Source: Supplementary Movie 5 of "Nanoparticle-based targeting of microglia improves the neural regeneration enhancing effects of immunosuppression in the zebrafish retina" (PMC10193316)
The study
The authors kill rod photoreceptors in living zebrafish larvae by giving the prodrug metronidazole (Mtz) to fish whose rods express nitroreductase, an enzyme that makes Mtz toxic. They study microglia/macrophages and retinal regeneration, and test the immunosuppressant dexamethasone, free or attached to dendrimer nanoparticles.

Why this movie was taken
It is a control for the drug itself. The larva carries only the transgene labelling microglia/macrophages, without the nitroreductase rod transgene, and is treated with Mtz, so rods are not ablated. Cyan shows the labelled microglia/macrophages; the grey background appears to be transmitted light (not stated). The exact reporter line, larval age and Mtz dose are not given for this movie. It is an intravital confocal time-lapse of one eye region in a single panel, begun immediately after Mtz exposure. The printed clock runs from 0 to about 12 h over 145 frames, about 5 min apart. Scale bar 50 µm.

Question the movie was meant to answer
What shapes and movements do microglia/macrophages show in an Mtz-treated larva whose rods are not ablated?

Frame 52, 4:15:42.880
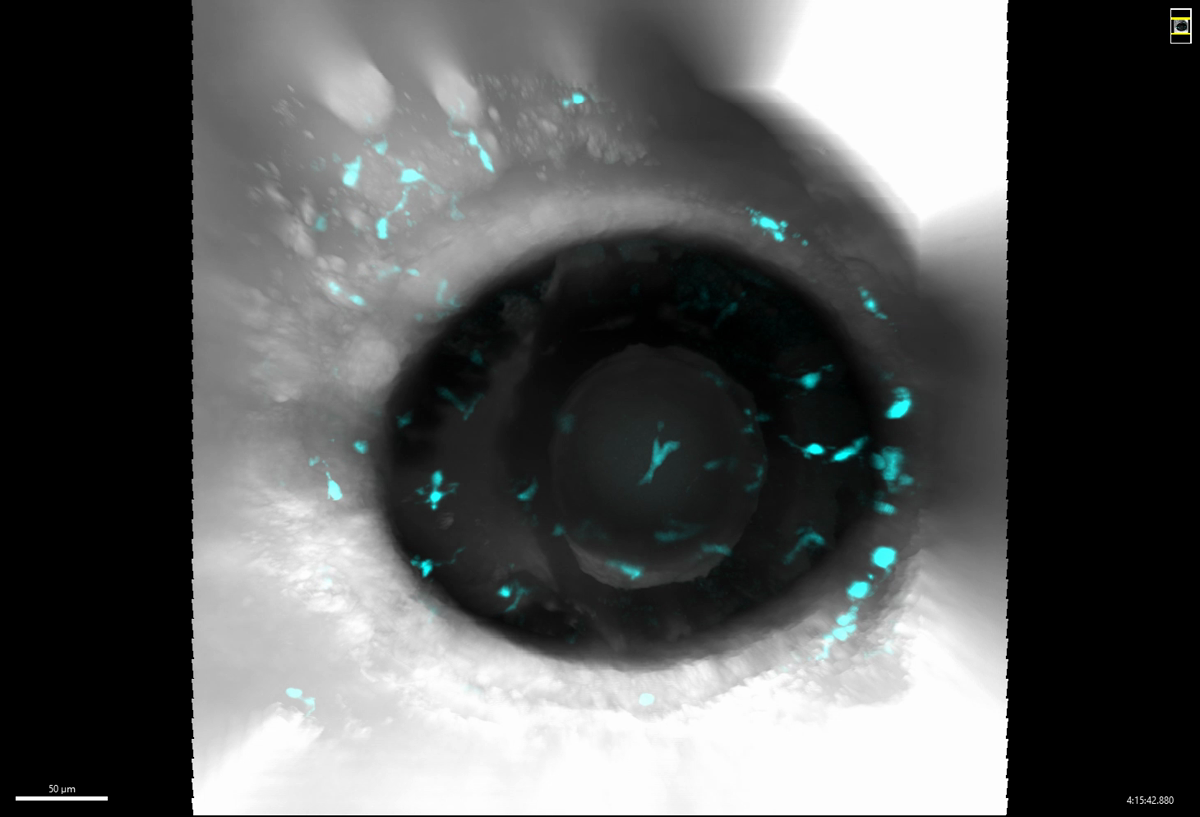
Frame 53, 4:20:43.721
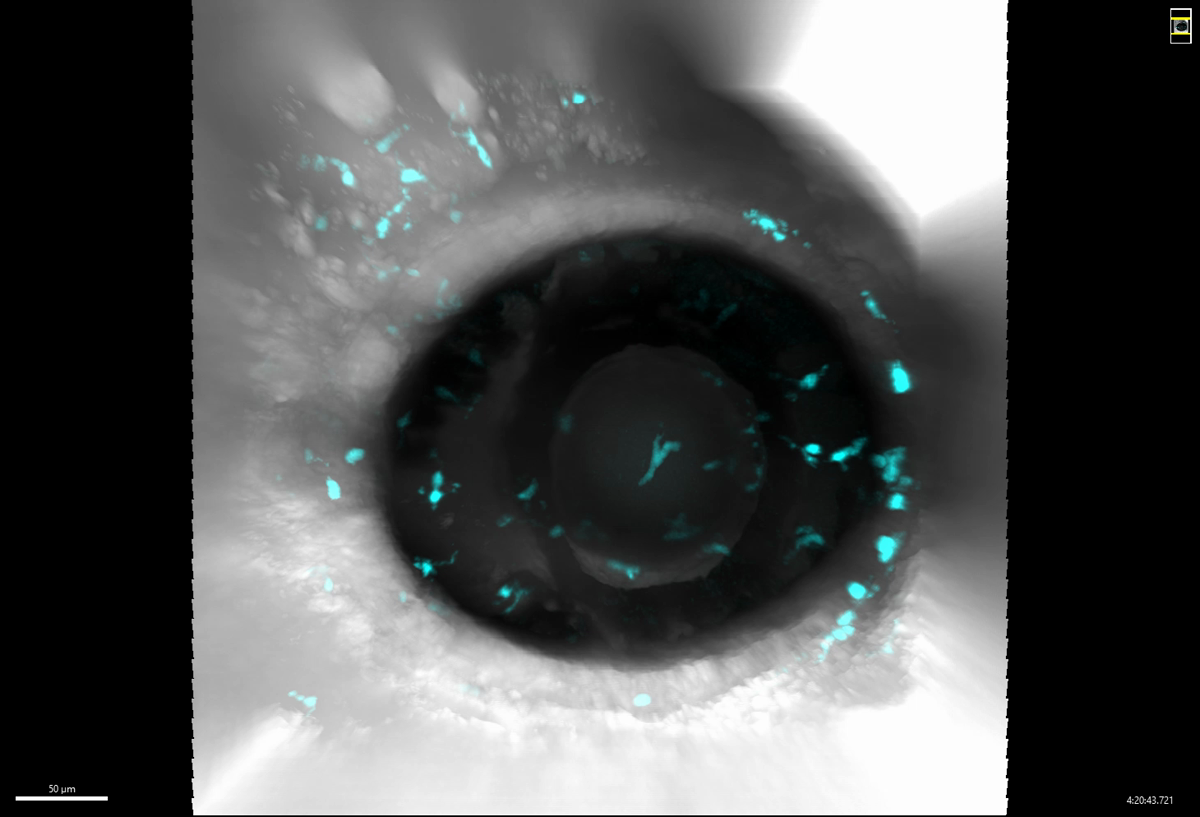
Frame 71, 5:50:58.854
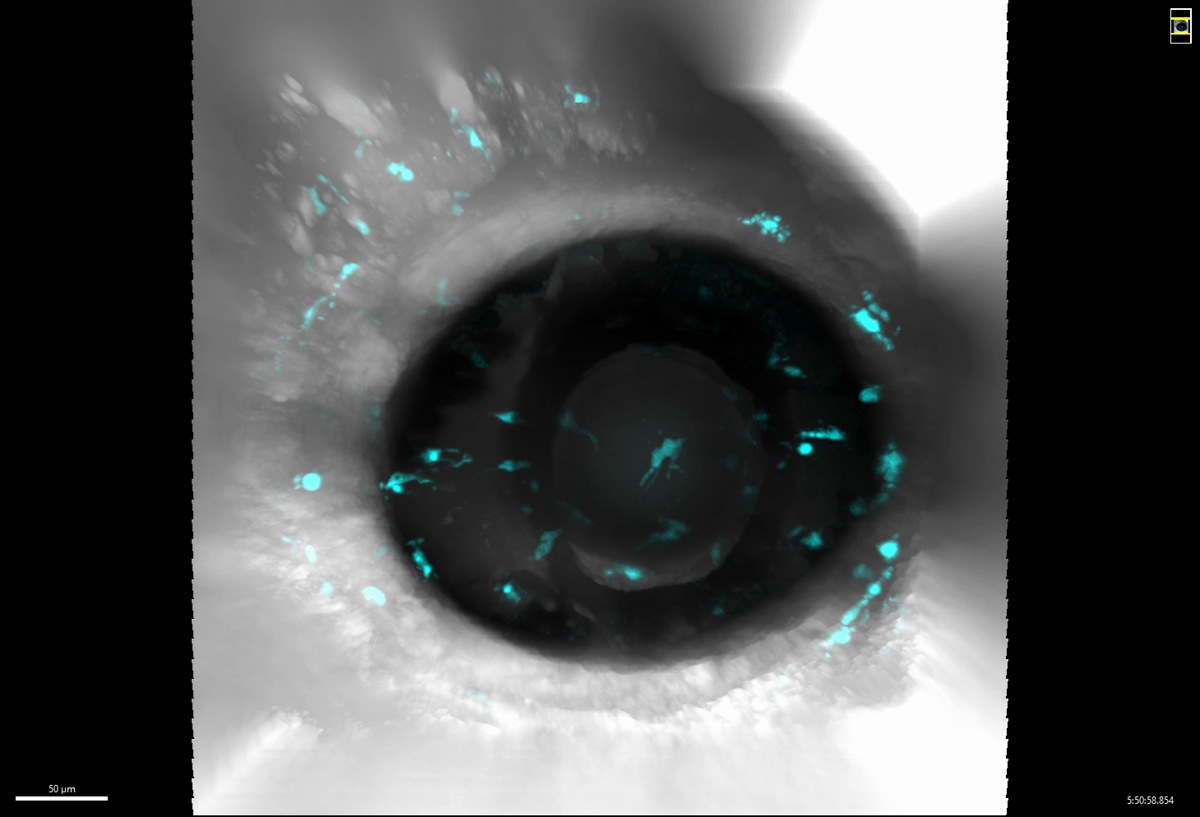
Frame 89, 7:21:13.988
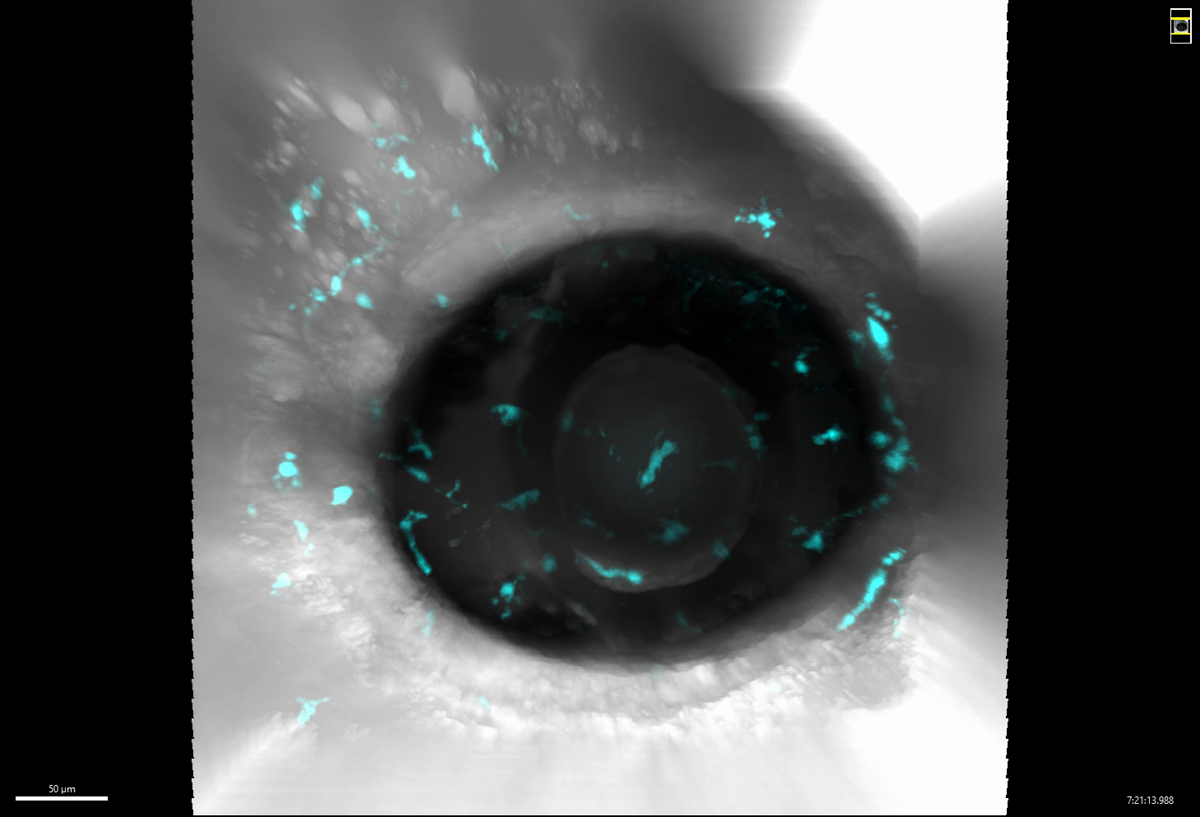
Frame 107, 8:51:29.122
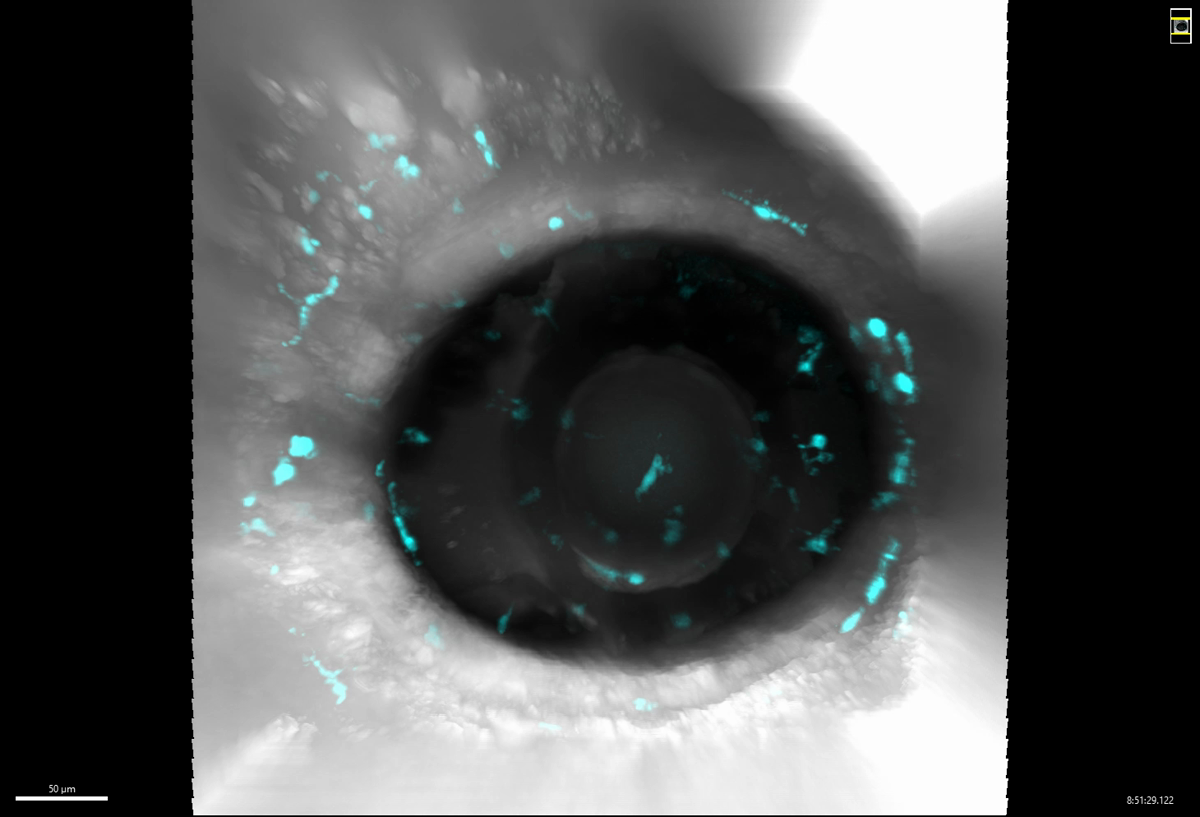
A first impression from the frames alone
Large rounded macrophages collect at one periocular spot and stay together to the end. At 4:05 to 4:45 a round cell and a tailed cell lie close together here. By about 5:05 one large bright round body occupies the place, with two-lobed outlines around 5:45 to 6:30. A second rounded cell then approaches over tens of micrometres, and from about 8:30 the two remain in contact as a changing lobed mass until 12:02. Other encounters in the movie are brief. Local debris, mounting damage or attraction between macrophages could hold them, and fusion is possible but not shown. This is the most activation-like behaviour in the movie, and it lies outside the retina.

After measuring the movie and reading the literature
Two rounded macrophages settle together beside the eye
In one drug-treated control fish larva, a rounded immune cell stopped just outside the eye and a second one joined it; they stayed close or touching to the end of filming without visibly merging, the longest-lasting round pair in that movie, for reasons that could not be tested.

What cannot be tested comes first: there is no untreated whole-eye movie, no death or nuclear label and no depth information, so the cause of this event, and any role of Mtz, are open. The count is one pair, in one larva.

Outside the eye, two rounded macrophages do come to share one spot. A round cell appears at the eye margin near a tailed cell. The tailed cell then slides away. The round cell moves another 30 µm and parks at about 6:26, staying within 6 µm until 10:22 while its short processes keep changing. A second rounded cell arrives from below, backing off once and overshooting, then hovers. For almost two hours the somata are 0 to 11.5 µm apart; steady joining in projection starts only at 10:27, not 8:30. In the last frames there are again two whole bodies, which argues against fusion. Membrane contact is inferred from shape changes, not shown.

Is it unusual? Against my first reading, a stricter test shows this to be the longest-lasting pair of round bodies in the movie: 24-25 frames against 15-16 for the next. When elongated cells are allowed, other places last longer, up to 47 frames, but the longest of these is largely a chain of elongated cells. Long occupation of a site by labelled cells is common outside the eye. So the first reader was right about round pairs and wrong only if all encounters are meant. In Movie 6, an ablated and injected larva, a much larger periocular cluster forms; that shows clustering can occur there, not that it does in healthy fish.

The likeliest account, about 65% and inferred, is that a macrophage settled at a local niche and a wandering neighbour joined it. The spot lies over a smooth oval area already present at the start, which I could not identify. The nearest published result is that one or two macrophages normally sit beside each uninjured neuromast (PMC7820375). A small dying cell or minor damage remains a real rival (about 18%); my search for debris had no positive control.

The paper reports mostly ramified microglia, no gathering in any retinal region and no significant group effect of Mtz. One pair outside the retina does not contradict this. The cells are visible, unremarked, in the 8 h and 10 h stills of Supplementary Fig. 3a. I rate this a small instance of a known kind of behaviour; what is left as new is only one pair's time course.

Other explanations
1. Local cell death, debris or mounting damage (about 18%). For: late arrival, rounding, enlargement, longest round pair; copper damage turns ramified olfactory macrophages round and swollen (PMC7848073). Against: no wound or debris recognised in transmitted light, but that test had no positive control and would miss a small corpse.
2. Overlap at different depths without contact (about 10%). For: projection, z-step 5 µm in Methods. Against: outlines change shape against each other and the bodies stay together from frame 126 to 145. Not excluded. Apparent enlargement could also be a depth or brightness effect.
3. Mtz-induced macrophage activation (about 5%). Against: no significant Mtz effect on speed, displacement or sphericity, n = 7 larvae per group. These averages would miss one pair, so this is weak evidence.
4. Fusion or division products (about 2% together). Against: two whole bodies at frames 141-145; joined area 181-246 µm² in frames 126-133 is no more than two cells' sum; B is followed in from at least 35 µm away.

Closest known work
Nearest: PMC7820375 (opened). Same: 1-2 macrophages normally sit within 25 µm of uninjured peripheral neuromasts. Different: fixed, identified sites; the passages I read do not track a pair over hours. Left as new here: only the time course of one pair (parking, arrival, hovering, abutting, re-separating) at an unidentified site.
PMC7848073 (opened): macrophages populate the normal olfactory organ and round up after copper damage; known site and known damage.
PMC9503817 (opened): macrophages pack at a brain stab wound (about 6 µm spacing against 24 µm in controls); many cells and an injury.
PMC7237208 (opened): branched stationary and amoeboid motile mpeg1+ cells in skin, described at 22 dpf, older than these larvae are likely to be.
PMC8115330 (not opened, abstract only): macrophages switch shape while migrating.
PMC10193316 (source, opened): same cells in stills, not discussed.

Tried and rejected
My own first claim that longer pairing elsewhere makes this pair unexceptional: narrowed, because with round bodies only it is the longest and the longer site is mainly elongated chained cells. Splice or jump artefact: joining at frame 126 precedes the brightness step at 127 and contact is already close at 125, with no detected shift. Merging of the tailed cell into A: it is seen moving away. Fusion: re-separation. Visible debris: none recognised, weak test without positive control. One run returned no output and was redone as a check.

